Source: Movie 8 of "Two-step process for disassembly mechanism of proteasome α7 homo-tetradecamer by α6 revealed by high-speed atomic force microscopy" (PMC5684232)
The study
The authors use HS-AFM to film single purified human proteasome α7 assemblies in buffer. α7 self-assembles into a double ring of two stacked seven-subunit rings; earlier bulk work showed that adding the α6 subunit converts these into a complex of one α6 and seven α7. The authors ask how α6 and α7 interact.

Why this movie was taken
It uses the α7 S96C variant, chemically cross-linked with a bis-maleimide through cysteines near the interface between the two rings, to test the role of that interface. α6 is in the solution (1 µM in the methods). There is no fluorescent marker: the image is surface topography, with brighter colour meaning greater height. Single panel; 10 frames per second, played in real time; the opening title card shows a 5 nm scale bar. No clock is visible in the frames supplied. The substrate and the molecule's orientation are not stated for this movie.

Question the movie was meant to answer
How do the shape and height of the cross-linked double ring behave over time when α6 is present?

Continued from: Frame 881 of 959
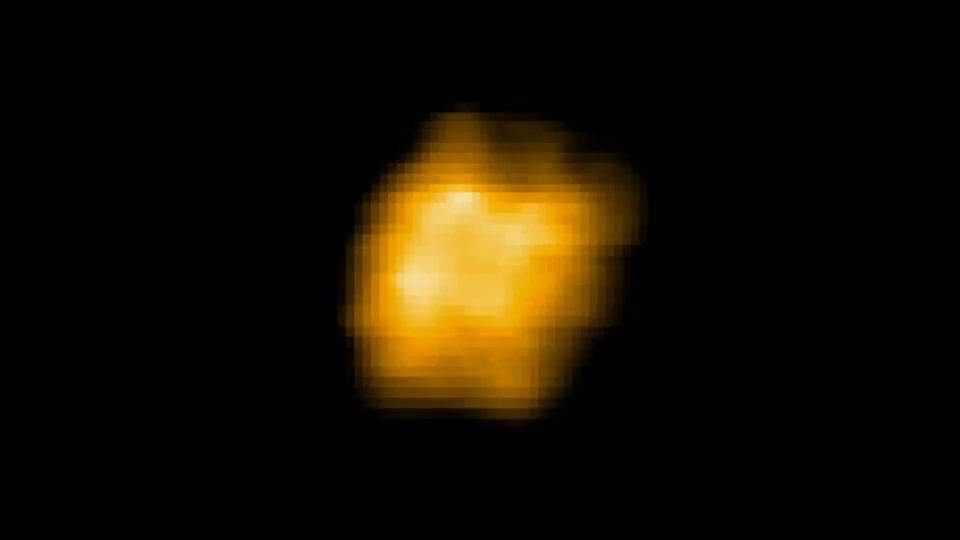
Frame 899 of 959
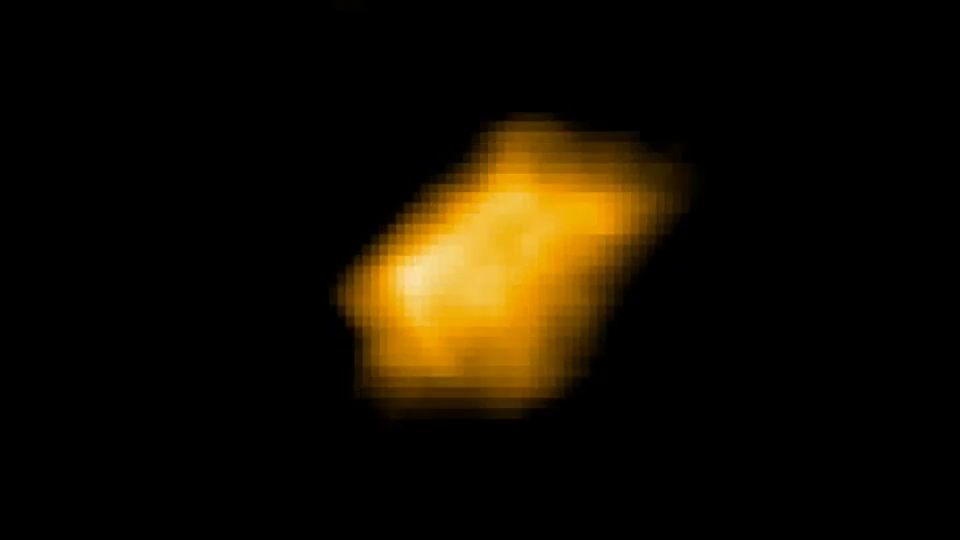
The cross-linked α7 stack probably slides or is nudged sideways by about 3 nm within the last image, 0.1 seconds, without coming apart. Its upper half is displaced toward the end away from the edge peak while its base stays put, so the compact outline becomes a slanted one. The width along each scan line hardly changes, which is what a molecule moving during a line-by-line scan would give; sudden scanner drift would look the same. A docked α6 should add width and a raised feature, and a lost ring should lower the plateau. I see neither, though the dip and edge peak persist. A true shear of one ring over the other is possible, but the bis-maleimide bridges should limit it, and only the next images can tell.

Before this, the plateau and its high spots rise and settle within about 0.4 seconds, like the earlier reversible changes. A tall bar and a short spur each last one view, probably tip-dragged loops or tracking errors. The usable record is now about 27 seconds.

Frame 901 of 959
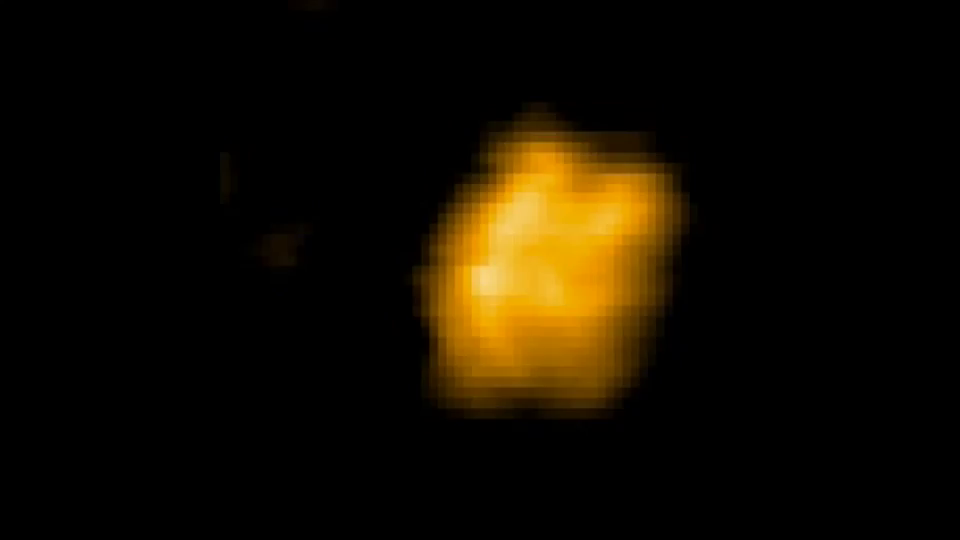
The cross-linked α7 stack has been displaced as one body and has not sheared. In the next image, 0.1 seconds later, its base and edge peak have shifted about 3-4 nm toward the side where the upper half already lay, and the slanted outline becomes compact again. A displacement partway through one scan explains this best: the lines taken before it recorded the old position and those after it the new one. Ring-over-ring slip, which I left open last time, should have left a lasting offset.

The movement could be a slide along the substrate, a push from the tip or a sudden scanner shift. A faint, low patch also appears about 10-11 nm from the stack's edge peak, with another at the margin. Both lie on the side the stack moved away from, so a scanner shift could have brought them into view; passing α6 or noise is also possible.

The plateau is slightly lower and again shows raised spots around a dip, but there is no ring-sized drop and no docked α6.

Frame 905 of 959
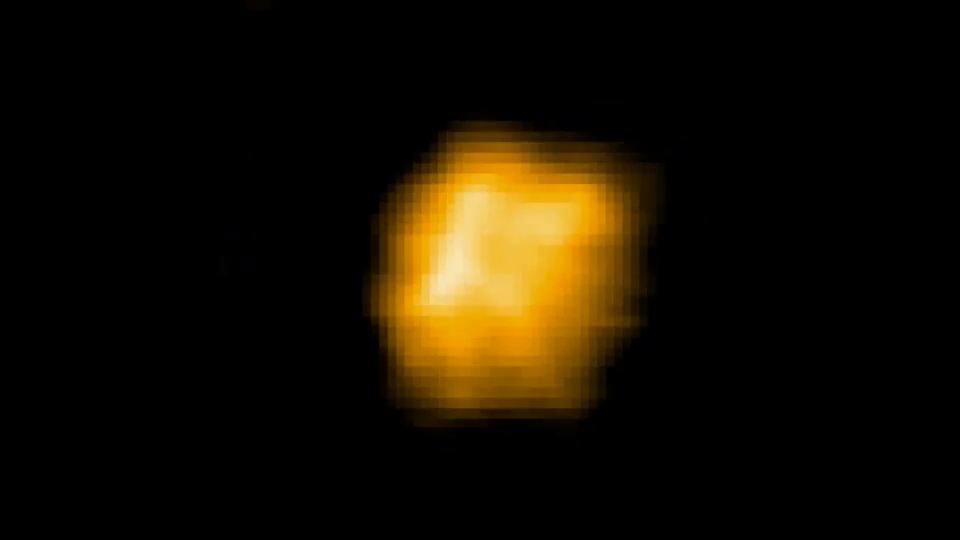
The cross-linked α7 stack moves back by roughly 2-2.5 nm by the next image, 0.1 seconds later, undoing more than half of its recent jump and staying in one piece. Its edge peak, the spots around the dip and the outer borders all shift the same way, so the two rings are travelling together. The far position was therefore held for only about one image, and so quick a return weakens the idea of a lasting slide to a new place on the substrate. A scanner shift that is recovering, or a stack held at one point and nudged by the tip, fits better. The faint patch beyond the edge peak has almost gone, too weak to follow and tell these apart, and it gives no evidence of α6 binding.

The plateau also rises, and the edge peak stretches into a ridge joining the neighbouring high spot while the dip fills in. Earlier rises like this reversed, so rocking or altered tip tracking is likelier than α6 docking, especially as the outline gains no width. There is still no ring-sized drop in height.

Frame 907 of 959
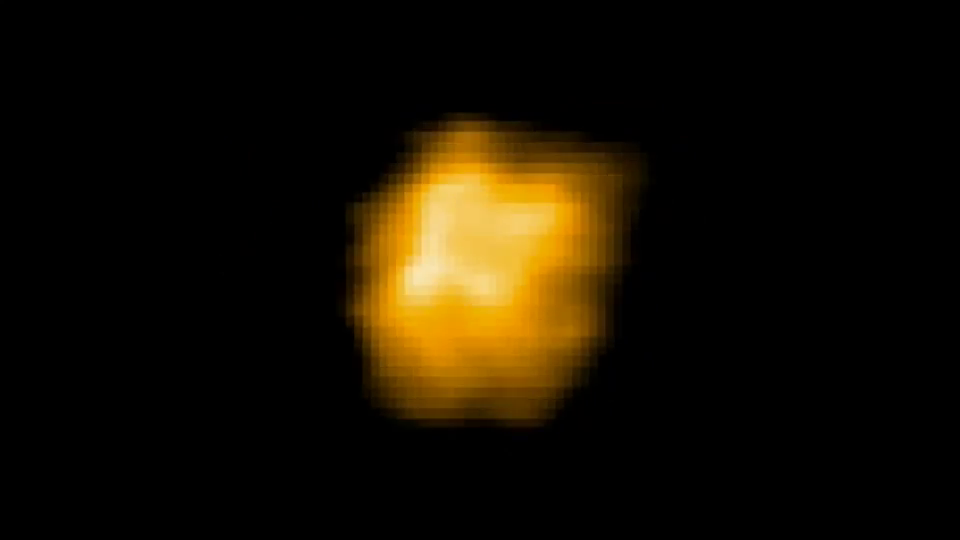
The cross-linked α7 stack keeps moving back as one piece, by about another 1-1.4 nm in the next 0.1 seconds. Together with the previous step, this undoes nearly all of its 3-4 nm jump within about 0.2 seconds; the whole excursion lasted only about 0.3 seconds. The edge peak, the neighbouring high spots and both side borders shift together, so the rings show no sign of slipping over each other. Such a full return argues further against a lasting slide. A scanner shift that recovered, or a stack still held to the substrate and springing back after a nudge from the tip, both fit.

The plateau stays high and its dip remains shallow, while the spot beside the edge peak sharpens and a small notch separates the two. A low pocket deepens on the opposite flank. These local changes probably reflect slight rocking or mobile α7 loops. The outline gains no α6-sized addition and the plateau shows no ring-sized drop, so the assembly looks intact after the disturbance.

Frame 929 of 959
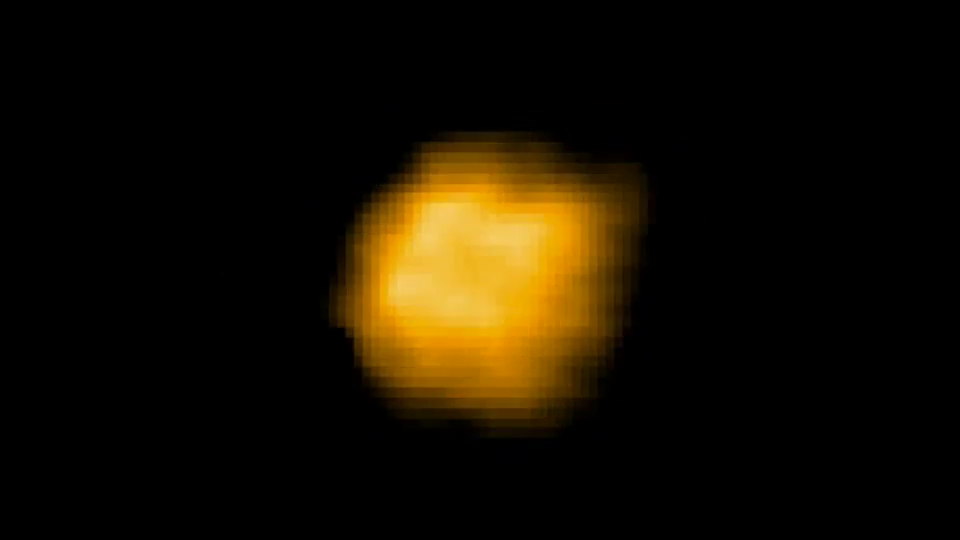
The cross-linked α7 stack has settled after its jump and return, and stays whole for another 0.7 seconds, about 28 seconds of usable record. The plateau and outer borders end only about 1 nm from where they were, moving largely together, with no second jump. The disturbance therefore left no lasting ring-over-ring offset and no visible loss of a ring. This short calm does not separate a recovered scanner shift from a held stack springing back.

The edge peak rises sharply, then sinks almost to plateau level within the last 0.2 seconds, while the spots around the dip merge and separate until a broken rim surrounds it again. That is the same top that was seen before the jump, so mobile α7 loops or slight rocking still fit best. The low pocket on the opposite flank fills, reappears briefly and fills again, so its earlier deepening was flicker rather than lost material. Nothing α6-sized stays on the outline.

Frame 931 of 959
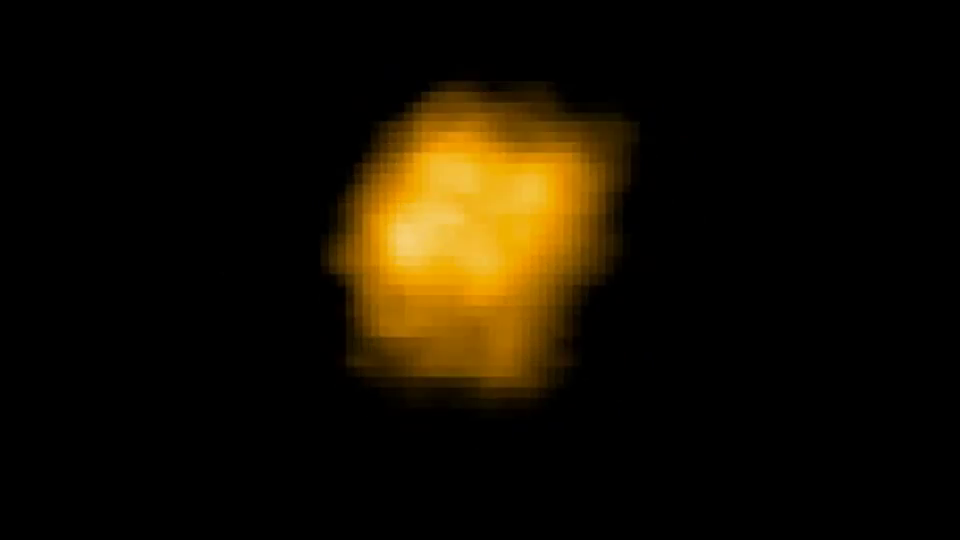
The cross-linked α7 stack jumps again, by about 2-2.5 nm between two consecutive images 0.1 seconds apart, so the calm I described in the last note was short-lived. The edge peak, the other three high spots around the dip and the outer rim above them travel together, and the spots keep their arrangement. This looks like one rigid body moving, not the rings parting. The direction is mostly across the scan lines, whereas the earlier jump ran along them. It brings the plateau back to about where it lay for much of the movie, before it crept away over the last few seconds.

The base follows by only about 1.3 nm and lies slightly toward the edge-peak side, leaving a longer, squarer lower end. As before, movement during a single scan would cause this; a ring slipping over its partner would need the offset to last. A loosely held stack, a tip nudge or a scanner shift all remain possible.

The edge peak is again the tallest point, but within its usual range. I see no ring-sized drop and no clear α6-sized addition.

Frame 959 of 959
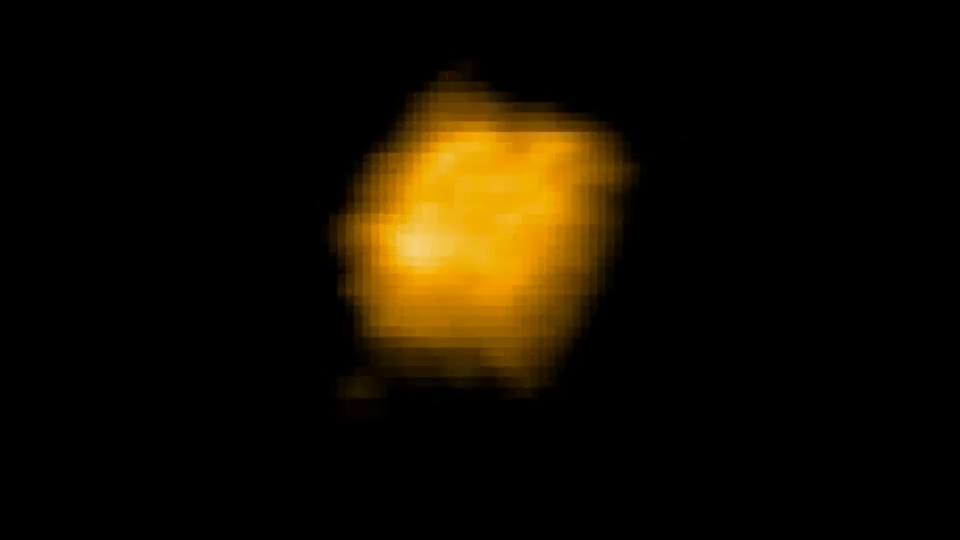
The cross-linked α7 stack ends the movie as one particle, after about 29 seconds of usable record with no confirmed ring loss, no furrow between two lobes and no lasting α6 docking. The squarer lower end is gone in the next image, so it was movement during a scan, not one ring slipping over the other. The edge peak stays within about 1 nm of where the second jump left it, so this displacement, unlike the first, does not spring back by the end.

The high spots merge into ridges, a faint fringe flickers beyond the base for one image, and the lower end notches for about 0.2 seconds, then fills. In the very last image the plateau drops while the edge peak stays prominent. Several earlier single-image dips went as low and recovered, so rocking or tip tracking fits better than losing a whole ring, though no later image can test it. A faint patch beside the base is probably noise or a passing molecule.

Overall, the behaviour fits an interface closed by bis-maleimide bridges resisting α6, but one molecule watched for half a minute cannot prove that cause.

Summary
Α7 normally shares the proteasome's outer ring with six other α subunits, but alone it forms stacked homo-heptamers. In bulk work, α6 converts these into complexes of one α6 and seven α7 (PMC4677347); later work describes α6 first cracking the interface between the rings, then occupying a single ring's pore (PMC6539845). Here bis-maleimide bridges should hold the two rings together, hindering that route.

Each AFM image is held for three movie frames, so at ten images per second the movie lasts about 32 s. The first two seconds are a held still. From frame 97 to 959, about 29 s, the stack stays one compact particle about 14 by 12 nm, with no confirmed ring loss, furrow or lasting addition. Its plateau and edge peak fluctuate reversibly, probably through rocking, mobile α7 loops or changed tip tracking. Low material lines one edge in two images (frames 445-449, about 0.2 s). Around frame 900 the stack is displaced 3-4 nm as one body and nearly returns within about 0.3 s; it jumps again at frame 931. The plateau drops in the last image, no lower than earlier dips that recovered.

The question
The cross-linked double ring keeps its overall shape and relative height for about 29 s with α6 present, apart from reversible fluctuations and whole-body jumps. Frames 97-443, 451-881 and 907-959 show no lasting α6-sized feature or confirmed ring-sized drop. The slanted outline at frame 899 is compact again by 901, arguing against ring slip.

No furrow deepens beyond about 14% of the particle's apparent height. The study's movies of uncross-linked stacks with α6 (Movies 7 and 9) show two lobes with far deeper furrows, and in Movie 9 the lobes part. This contrast supports a closed interface. However, in Movie 9 they part lastingly only after roughly 35 s, so 29 s without splitting is weak evidence alone.

The movie answers the question partly. It has no height scale, so neither absolute height nor two layers can be verified. The title states non-binding, and the frames agree for stable docking, but contacts of 0.1-0.2 s cannot be excluded. One molecule cannot show that the bridges are the cause.

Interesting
1. A low strip about 6 nm long beside the stack (frame 445) is gone by 451, and fainter fringes flicker at the same edge (frames 121, 185, 617, 937). They could be α6 touching a weak site outside the closed interface. Confidence is low: the stack also stretches and its top dips at frame 445, as rocking or tip drag would give. Compare how often strips appear with and without α6, across α6 concentrations and tapping forces.

2. The edge peak recurs within about 1 nm of one place in over nine-tenths of images, and raised spots 3-4 nm apart repeatedly surround a shallow dip (frame 769). They span only about 5 nm, too little for seven subunits at that spacing. The stack may lie on its side, showing the upper subunits of both rings; its elongated outline fits that. Mobile loops around a tilted pore are the alternative. I am confident the feature persists, but unsure of its identity, since tip shape could contribute. Image many molecules with different tips and known orientations, and test loop-truncated α7.

3. The stack jumps and nearly returns (frames 899-907) without visible ring slip. A stack held at one point could spring back after a nudge. Confidence is low, because a scanner shift also fits. Include a fixed marker in the scan and vary tapping force and substrate attachment.

